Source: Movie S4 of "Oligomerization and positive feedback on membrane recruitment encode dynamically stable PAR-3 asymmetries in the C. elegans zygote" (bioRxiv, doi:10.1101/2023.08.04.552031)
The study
The authors combine single-molecule imaging, particle tracking, genetic perturbation and modelling to study how the polarity protein PAR-3 binds to, assembles on and leaves the membrane of the one-cell worm embryo.

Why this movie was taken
It shows the raw data used to track individual PAR-3 molecules. PAR-3 is tagged with GFP at its endogenous locus; the related figure describes the embryos as wild type or control. Bright spots are PAR-3::GFP signals at the cell surface, seen by near-TIRF illumination. In the Methods for such data, a brief strong laser pre-exposure thins out the fluorescent molecules, followed by more than 60 s of recovery. One grey-scale panel; the anterior and posterior ends are not labelled. Streaming at high laser power, 20 frames per second (50 ms exposures), so fluorophores also bleach. The printed clock runs from 0 to 14 s; playback is 1.5 times real speed. No scale bar.

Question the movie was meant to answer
How do single PAR-3 molecules move at the membrane, how long do they stay, and does this depend on where they are?

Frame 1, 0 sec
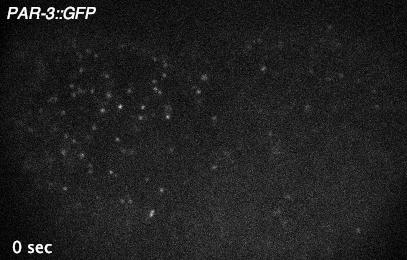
The C. elegans zygote is holding an unequal distribution of PAR-3 at its surface: labelled spots crowd one half, and only scattered ones occupy the other. The crowded half is probably the anterior, where PAR-3 is known to accumulate with PAR-6 and PKC-3. Cytoplasmic haze is at least as strong on the sparse side, so uneven illumination alone is unlikely to explain the difference.

From other work, PAR-3 cycles between cytoplasm and plasma membrane, binding membrane lipids and self-associating through its N-terminal CR1 domain. Oligomers should hold on by several contacts, so they should leave and diffuse more slowly than monomers. Actomyosin flow carries clusters anteriorly during polarity establishment, while posterior PAR-1 opposes PAR-3 oligomerization and cortical association.

The experiment asks whether the asymmetry reflects where PAR-3 binds, how long it stays, or how it moves. Pre-bleaching has left most PAR-3 dark, so a single visible GFP may ride in a larger, mostly unseen oligomer, and brightness is a poor guide to oligomer size. Some spots are compact and others faint and smeared; the smeared ones may be molecules diffusing within the 50 ms exposure or lying slightly out of focus. One frame cannot show mobility or lifetime, and later disappearances could mean unbinding or bleaching.

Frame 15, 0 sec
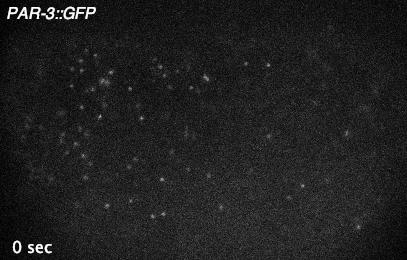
The zygote keeps PAR-3 crowded at one end while the visible molecules behind that pattern change within less than a second. In the crowded half, several spots stay almost in place throughout, including one near its centre and others toward its edge. Their neighbours, including the brightest spot at the start, vanish within a fraction of that time, while new spots appear nearby. The sparse half also shows brief spots, but one near its border with the crowded half persists with only a small displacement, so lasting attachment is not confined to the crowded region.

The lasting, nearly immobile spots are probably oligomers held by several membrane contacts, and the brief or smeared ones fast-diffusing monomers or small oligomers. Bleaching could explain losses but not appearances, which suggest binding from the cytoplasm, though GFP blinking or movement into focus could mimic it. The lasting spots share no obvious drift, but slow cortical flow would be hard to see over this interval.

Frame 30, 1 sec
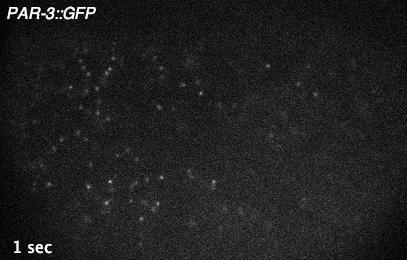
The zygote keeps its PAR-3 asymmetry through continued turnover, with individual molecules varying widely in how long they stay. In the crowded half, at least three spots remain for the whole interval with only slight shifts, as expected for oligomers with several membrane contacts. Another spot near the border appears early, beside a bright doublet, and outlasts it; such appearances probably report binding from the cytoplasm. An isolated compact spot well inside the crowded half vanishes almost at once, so being there does not guarantee a long visible stay.

In the sparse half, two spots also disappear quickly, but one far from the border stays nearly in place for most of the interval before it is lost. Less binding, rather than shorter stays alone, may therefore contribute to its sparseness, though a few spots cannot decide this. The crowded half still holds many spots despite bleaching, consistent with arrivals replacing losses. The persistent spots show no sustained shared movement toward the crowded end, so transport by flow is not evident here.

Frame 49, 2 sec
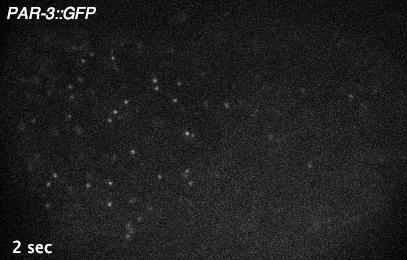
PAR-3 keeps a few firm attachments on the sparse half of the zygote's surface, but most copies that land there are held only briefly. In the sparse half, one spot stays nearly in place for the whole second, though it dims and brightens. Another, farther from the border, holds its position for most of the interval before vanishing. These are exceptions: of the spots that arrived over the first 1.5 s and could be followed, about three in five stayed visible for half a second in the crowded half, against about one in seven in the sparse half. Bleaching should act alike on both, so PAR-3 is probably released faster in the sparse half as well as binding there less often, though the sparse-half numbers are small.

In the crowded half, three spots persist with only small shifts. A fourth barely moves, then disappears abruptly, which could be release or bleaching of a single GFP. A small group appears midway near the centre of this half, and at least two members then remain, as expected if newly bound PAR-3 joins or forms slow oligomers. Fewer spots are visible by the end, so visible losses have probably outpaced arrivals; bleaching could account for this without net loss of PAR-3.

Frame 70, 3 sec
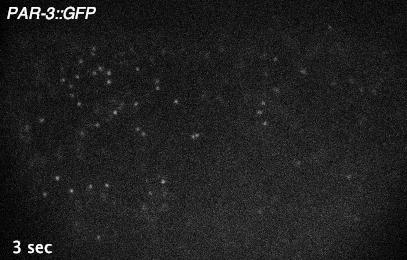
The zygote is binding PAR-3 in its sparse half and holding it there: near the border, two spots appear early and then barely move for nearly the whole second. A third beside them, visible with some flicker since the movie began, also stays put before vanishing late, after about 3 s, while another appears close by. Such slow, lasting spots are probably multivalent oligomers, so stable attachment is possible on this side of the border. They are a handful, however, and close to the border, so they do not show that PAR-3 is usually held this long in the sparse half.

The crowded half works alike: two spots hold their places throughout, while another stays fixed for over half the interval, dims and is lost. A pair appears midway and remains almost still, as expected if PAR-3 binds as, or quickly joins, an oligomer. No common drift emerges.

Visible spots have recovered rather than dwindled, so the fall noted earlier was probably a fluctuation, with arrivals from the cytoplasm, or recovery of blinking GFP, offsetting release and bleaching.

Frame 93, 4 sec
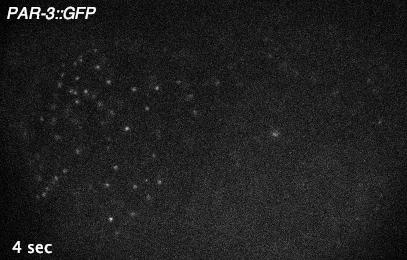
PAR-3 stays attached at selected sites in both halves of the zygote while its neighbours turn over. In the crowded half, one spot toward the border and another in its lower cluster remain for the whole second with only slight displacement. The latter gains a close neighbour and brightens, then dims. This could be a second PAR-3 joining the oligomer, or just two molecules passing within the resolution limit. A row of spots forms beside it and largely disappears within the second, while a separate arrival in this half stays almost still to the end, as expected of multivalent attachment.

In the sparse half, the trio near the border breaks up one by one. One member moves 2–3% of the cell's length toward the crowded half in under half a second and fades, while a neighbour barely moves before it vanishes about three-quarters of a second in. Because only one of them travels, individual diffusion is likelier than flow. The third member twice disappears and returns at nearly the same place, which looks more like GFP blinking than release and rebinding. Some short stays may therefore be interrupted long ones. A brighter, blurred spot appears nearby only at the end, so its mobility is unknown.

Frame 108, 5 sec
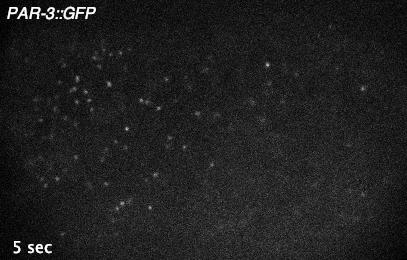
PAR-3 keeps long-lived attachments at the zygote's surface while other copies bind close beside them. In the crowded half, a spot near the centre holds its place throughout. It dims and recovers, so it could be one flickering GFP or an oligomer carrying more than one label. A neighbour appears midway, stays slightly apart and is gone by the end, so closeness need not mean joining. Farther toward the crowded edge, another lasting spot brightens and becomes elongated, as if a second labelled PAR-3 had bound within or right beside it.

In the sparse half, the brighter, blurred spot of unknown mobility now proves nearly stationary: it sharpens, holds its place, then vanishes by mid-interval. A second, farther from the border, appears early and also barely moves before being lost. This supports stable attachment beyond the border, though unbinding and bleaching remain inseparable. Two bright arrivals come too late to judge.

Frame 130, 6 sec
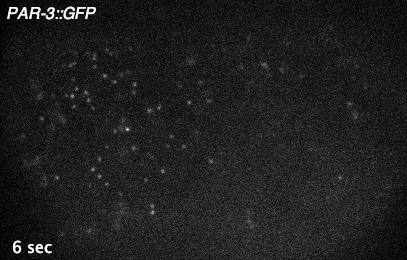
PAR-3 shows both long attachment and rapid loss in each half of the zygote, but long stays are much commoner in the crowded half: of the spots visible at the start, about three in five there last half a second, against one of six in the sparse half. That one is a late arrival from before, which keeps its place for nearly the whole interval. It dims, then brightens as a neighbour appears close on its crowded side, and the two blur together near the end. A spot beside it goes dark for about a quarter of a second and returns in place, probably GFP blinking. The other late arrival, farther from the border, fades within a fraction of a second.

In the crowded half, the central spot, probably the one followed earlier, persists while another neighbour comes and goes, then brightens after that neighbour is lost. GFP flicker or a newly bound label could explain this. Near the border, another lasting spot gains a neighbour and briefly looks like one brighter spot, then two are visible again, suggesting close passage or exchange rather than stable joining. The lasting spot farther toward the crowded edge brightens, then dims and disappears, through bleaching or release. Long-lived spots across the cell share no clear drift.

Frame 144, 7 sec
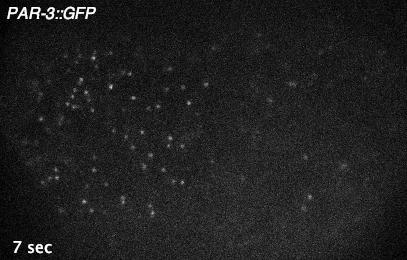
The zygote now holds PAR-3 for a long stay well away from the border in its sparse half, reducing the earlier concern that only molecules near the border attach stably there. One spot appears early and remains almost in place to the end; another arrives midway nearby and also stays. Both behave like multivalent oligomers. The region remains sparse despite them, partly because its other copies are soon lost: none of the nine or so spots it showed at the start lasts half a second, against more than half of those in the crowded half. Faster release, less frequent binding, or both would give this.

In the crowded half, several arrivals also settle with little movement: one just outside the upper cluster grows bright and persists, and others hold their places between the centre and the border. Older spots near the border stay fixed throughout, with no common drift. The central spot nearly vanishes, returns brightly at the same place, dims and is lost by the end. GFP blinking, or a labelled PAR-3 binding an existing unseen oligomer, could explain that return, so brightness still cannot measure oligomer size.

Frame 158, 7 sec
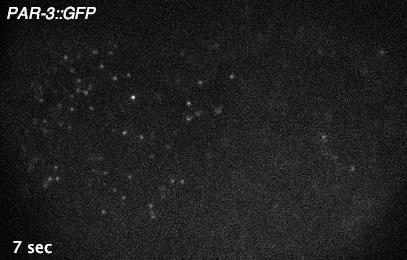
PAR-3 keeps a few stable footholds while most neighbouring labels turn over. In the crowded half, one spot stays fixed throughout, becomes a close doublet, then ends as the brightest single spot. A second labelled PAR-3 may have bound the same oligomer or settled within the resolution limit, though GFP flicker could also contribute. Of a small group that appears nearby midway, only one member is still visible at the end. An older pair also loses its members one after the other, so neighbouring labels need not disappear together.

One lasting spot near the border edges slightly toward the crowded end while another beside it stays put, which suggests slow individual diffusion more than shared flow.

The two stable spots in the sparse half are lost early. A blurred one near that half's far end flickers in place throughout, tentatively extending lasting attachment there. Fewer spots are visible overall by the end, so losses, including bleaching, have outpaced arrivals.

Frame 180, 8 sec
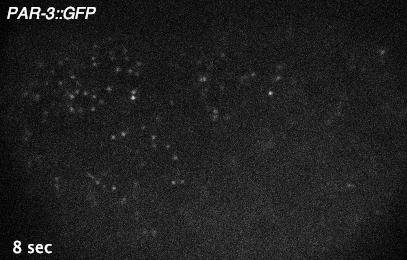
PAR-3's mobility varies even between neighbours in the zygote, which suggests the cortex is not simply carrying every copy along. Near the centre of the crowded half, one spot stays fixed while another beside it shifts gradually across the cell, rather than toward either pole, and dims. That fits individual diffusion, perhaps of an oligomer with fewer membrane contacts, better than shared flow. A third member of this group appears early and settles almost in place.

The brightest spot keeps its position all second despite dimming, as expected of firm, multivalent attachment; a close neighbour arrives too late to tell whether it joins.

Stable attachment now has better support near the sparse half's far end: a sharp, bright arrival stays put for about 0.6 s before vanishing by release or bleaching. The flickering spot noted earlier also persists, but it is nearly twice as broad as the sharp spots, so it may be out of focus and is weaker evidence. The crowded half stays well populated, so arrivals or GFP recovery are still offsetting much of the visible loss.

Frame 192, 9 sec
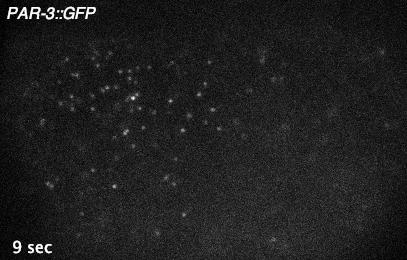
PAR-3 molecules are settling close together on the zygote's crowded half without necessarily joining. The brightest spot holds its place throughout, and the neighbour that had just arrived stays beside it but can still be told apart at the end. Two labels that light microscopy can resolve are probably too far apart to share one small oligomer, so these look like separate attachments, perhaps in a favourable patch or just by chance. Near the centre of this half, another lasting spot becomes an elongated close pair and stays that way, so there a shared oligomer remains possible.

Toward the lateral edge, a pair flickers: one member disappears while the other remains, then returns brightly in the same place, more like GFP blinking than rebinding.

In the sparse half, a bright spot near the border dims and is lost, while one farther out holds nearly still for much of the interval before vanishing. Arrivals in the crowded half near the border sustain the asymmetry, and fixed spots there again show no common drift.

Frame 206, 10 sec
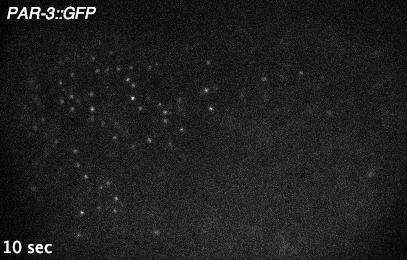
PAR-3 is showing loose association beside a firm attachment in the zygote's crowded half. The brightest spot stays fixed, while the neighbour resolved beside it shifts from one side to directly above it, still resolvable at times, and is no longer evident beside it by the end. That supports two separate attachments, the neighbour probably with fewer membrane contacts. The elongated pair near the centre, a possible shared oligomer, fades by mid-interval, so any such link did not keep its labels visible for long.

Closer to the border, a new pair settles midway and stays two distinct spots with only small jitter. Two older spots there, and two in the lower cluster, hold their places for all or most of the second, again without shared drift.

In the sparse half, two spots appear far from the border and vanish within about a tenth of a second, too quickly for bleaching alone to be the likeliest cause. They are probably weakly bound PAR-3, so brief and lasting stays coexist there too.

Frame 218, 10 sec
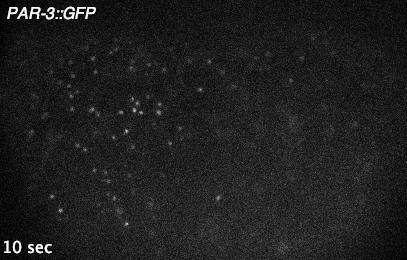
PAR-3 is collecting into a patch of separate, firmly held attachments near the centre of the zygote's crowded half. Two spots appear early beside an existing one, and all three then barely move for the rest of the interval. The formerly brightest spot just above them flickers and ends dim at the same place, and another label settles between them by the end. Most members remain resolvable, so these are probably distinct oligomers; the local crowding could be a favourable patch or chance.

A pair nearer the border, by contrast, loses its upper label and then its lower, without either visibly moving away, whereas two neighbours stay almost fixed throughout. Another spot at the border dims, brightens sharply and then vanishes, so brightness does not predict remaining stay.

Far from the border, the sparse half shows only brief or smeared signals this time. The lasting attachments noted there earlier may therefore be uncommon, though bleaching and small numbers prevent a firm comparison.

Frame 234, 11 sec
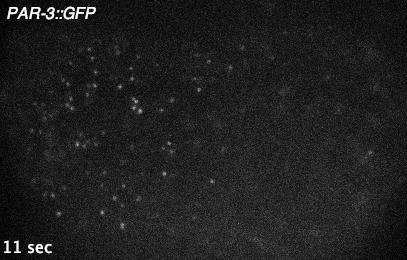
PAR-3 is keeping its patch near the centre of the crowded half for the whole second: four members hold their places while their brightness varies. Late on, a smeared signal appears beside the lowest member, sharpens into a close neighbour, and only one brighter spot remains. This could be a diffusing PAR-3 captured at an existing attachment, although two overlapping labels or flicker would look the same.

Closer to the border, a fixed spot gains a neighbour early, and the two stay distinct and almost still. Another label arrives nearby past mid-interval and holds its place to the end. The patch loses the upper of two neighbours on its border side while the lower dims but persists, and no shared drift appears.

The sparse half also binds PAR-3 firmly again. A bright arrival well beyond the border remains for about 0.6 s, shifting slightly away from the crowded half; it dims, then brightens strongly and vanishes within two exposures, through release or bleaching. Near the far end, a fainter spot flickers and wanders a little for about as long, and as it goes another appears close by. The absence noted last time was therefore probably a fluctuation among few molecules.

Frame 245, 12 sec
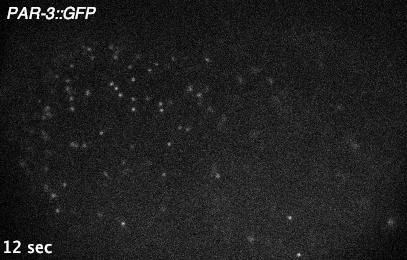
PAR-3 in the crowded half keeps firm attachments beside looser ones. In the central patch, two members hold their places throughout. The lowest member, which had seemed to take in a neighbour, is smeared beside its border side again, then gives way to a faint, displaced signal that is lost. A brief encounter now fits better than the lasting capture suggested last time.

Just above, three spots form a short row and stay to the end, each jittering separately. Two pairs closer to the border also persist, with flicker. A lasting spot at the border shifts slightly away from the crowded end while another deeper in that half stays fixed, so slow individual diffusion is again likelier than shared flow.

In the sparse half, the spot that had just appeared near the far end stays close to its place for about a quarter of a second, then disappears. Three new arrivals well beyond the border barely move before the end, one blurred and one very recent. PAR-3 can therefore still bind there in a slow, probably oligomeric form.

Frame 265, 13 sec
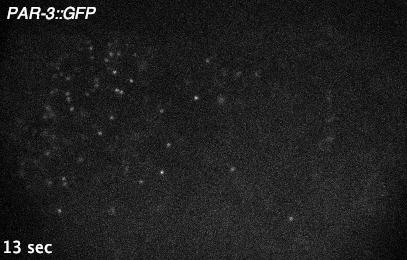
PAR-3 is holding one firm attachment well inside the sparse half of the zygote for the whole second: of the three arrivals noted there, one barely moves and is still visible at the end, while the blurred and most recent ones vanish early. This is among the clearest evidence that stable, probably oligomeric binding is possible there but rare.

Near the border, a spot appears early on the crowded side and then moves progressively away from the crowded end, while lasting spots nearby stay almost fixed. That opposes the expected anterior flow and suggests slow individual diffusion. One fixed neighbour brightens sharply at the end, through GFP flicker or another label binding.

The central patch is breaking up: its two lasting members lose their signal in place, through release or bleaching. The row above ends as a close, jittering pair. Nearer the border, one member of another pair disappears, returns in place and is lost again, probably partly blinking. Fewer spots remain overall, but the asymmetry persists.

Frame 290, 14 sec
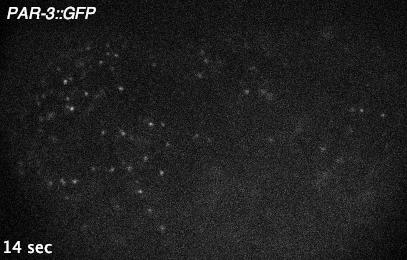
PAR-3 ends the movie still firmly held in many places and still unevenly distributed. In the crowded half, one spot toward its edge and two near the border stay almost fixed throughout, and so do the sites of two new arrivals in a group forming nearby from mid-interval. In contrast, a very bright arrival near the centre is gone from its site within about a quarter of a second. The row above grows from a pair to three spots and ends as one, so crowding there does not secure lasting visible attachment.

In the sparse half, the firm spot followed last time is lost early, through release or bleaching. At the border, a spot visible almost without a break for about 5 s stays put to the end. Of several spots that appear late near the far end, one already holds its place for about 0.6 s; the others are mostly faint and too recent to judge.

Across the movie, no shared drift emerges. Slow and brief binding occur in both halves, but in different proportions: about half of the followed spots last half a second in the crowded half, against about one in seven in the sparse half. Shorter stays therefore contribute to the asymmetry together with rarer arrivals, although few molecules and fluorophore loss blur the exact values.

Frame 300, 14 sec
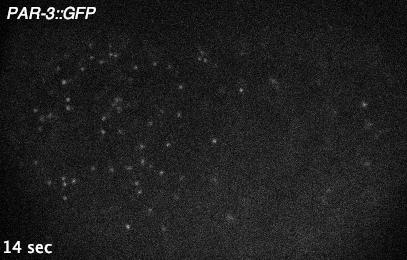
PAR-3 finishes the movie with the same mixture of firm and brief attachment in both halves, and the sparse half's far end now adds evidence for firm binding. One spot there, already held for about 0.6 s, stays almost in place for this further half-second, shifting slightly and varying in brightness, so its visible stay exceeds a second. Two beside it are lost, and a bright flash nearby fades within a few exposures. The long-lived spot at the border persists too.

In the crowded half, several spots near its centre hold still. One gains a resolvable neighbour and both brighten together; by the end only a faint signal remains, probably because GFP flickered, bleached or left. Two arrivals, one toward the lateral edge, settle without visible wandering, as expected if PAR-3 binds as, or quickly joins, an oligomer. The brightest spot dims sharply near its original position, again showing that brightness does not predict persistence.

Turnover continues without shared drift or loss of the asymmetry.

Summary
PAR-3 in the zygote forms a lasting asymmetric pattern from short-lived parts. From other work, it exchanges between cytoplasm and membrane, and self-association through CR1 promotes membrane association and slows diffusion (PMC10238861). Throughout 0–14 s, labelled PAR-3 crowds one half, probably the anterior, at about four times the number in the other. Individual labels turn over within fractions of a second to seconds. Some stay nearly fixed for a second or more, probably as oligomers; others flash or smear, probably as loosely bound monomers or small oligomers. A row of labels forms and largely vanishes around 4 s, and a central patch gathers around 10–11 s and breaks up by 13 s. The crowded half shows as many spots at 14 s as at the start despite bleaching, so binding from the cytoplasm, perhaps with GFP recovery from dark states, replaces the loss. The crowded half's spots share at most a drift of about 1% of cell length over the movie, so transport by cortical flow is not evident.

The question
The movie answers largely. Many PAR-3 spots barely move, a few shift individually (4, 8, 12 and 13 s), and smeared ones may diffuse quickly. Visible stays run from about a tenth of a second (sparse half, 10 s) to about 3 s in the sparse half (0–3 s) and about 5 s at the border (9–14 s). Both depend on position. Spots followed for at least 0.15 s remain visible for about 0.8–0.9 s on average in the crowded half but 0.3 s in the sparse half; nearly half against about one in seven last half a second. Sparse-half spots also move farther in 100 ms. New followable spots are three to four times rarer there. Shorter stays and rarer binding or assembly therefore both contribute. Spots of similar brightness differ in the same way, which argues against a detection effect, but bleaching and blinking shorten all these values, so they are not true residence times.

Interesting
First, PAR-3 can attach firmly well inside the sparse half (7, 13 and 14 s), although most copies there leave quickly. Posterior PAR-1, known to inhibit PAR-3 complex formation there (PMC5583741), may make such oligomers rare without abolishing them. I am confident of the difference in visible stays in this embryo but unsure of the cause. Bleaching-corrected lifetimes by position in several embryos, with and without PAR-1 or the CR1 domain, would test it.

Second, labels gather in a transient row (4 s) and a central patch (10–11 s), most members remaining resolvable. Across the movie, crowded-half spots are no closer together than chance predicts at their local density, so chance encounters are the simplest reading. A rare favourable lipid or cortical site is not excluded; a membrane or actin marker could reveal one.

Third, labels vanish and return at the same place (4, 7 and 13 s), and across both halves about a fifth of lost spots have a label there again within half a second, about three times the chance rate. GFP blinking is likeliest, but labelled PAR-3 joining an unseen oligomer could look identical. I am confident of the returns, not the mechanism. A photostable HaloTag dye, immobilized GFP controls and two-colour PAR-3 would separate these.

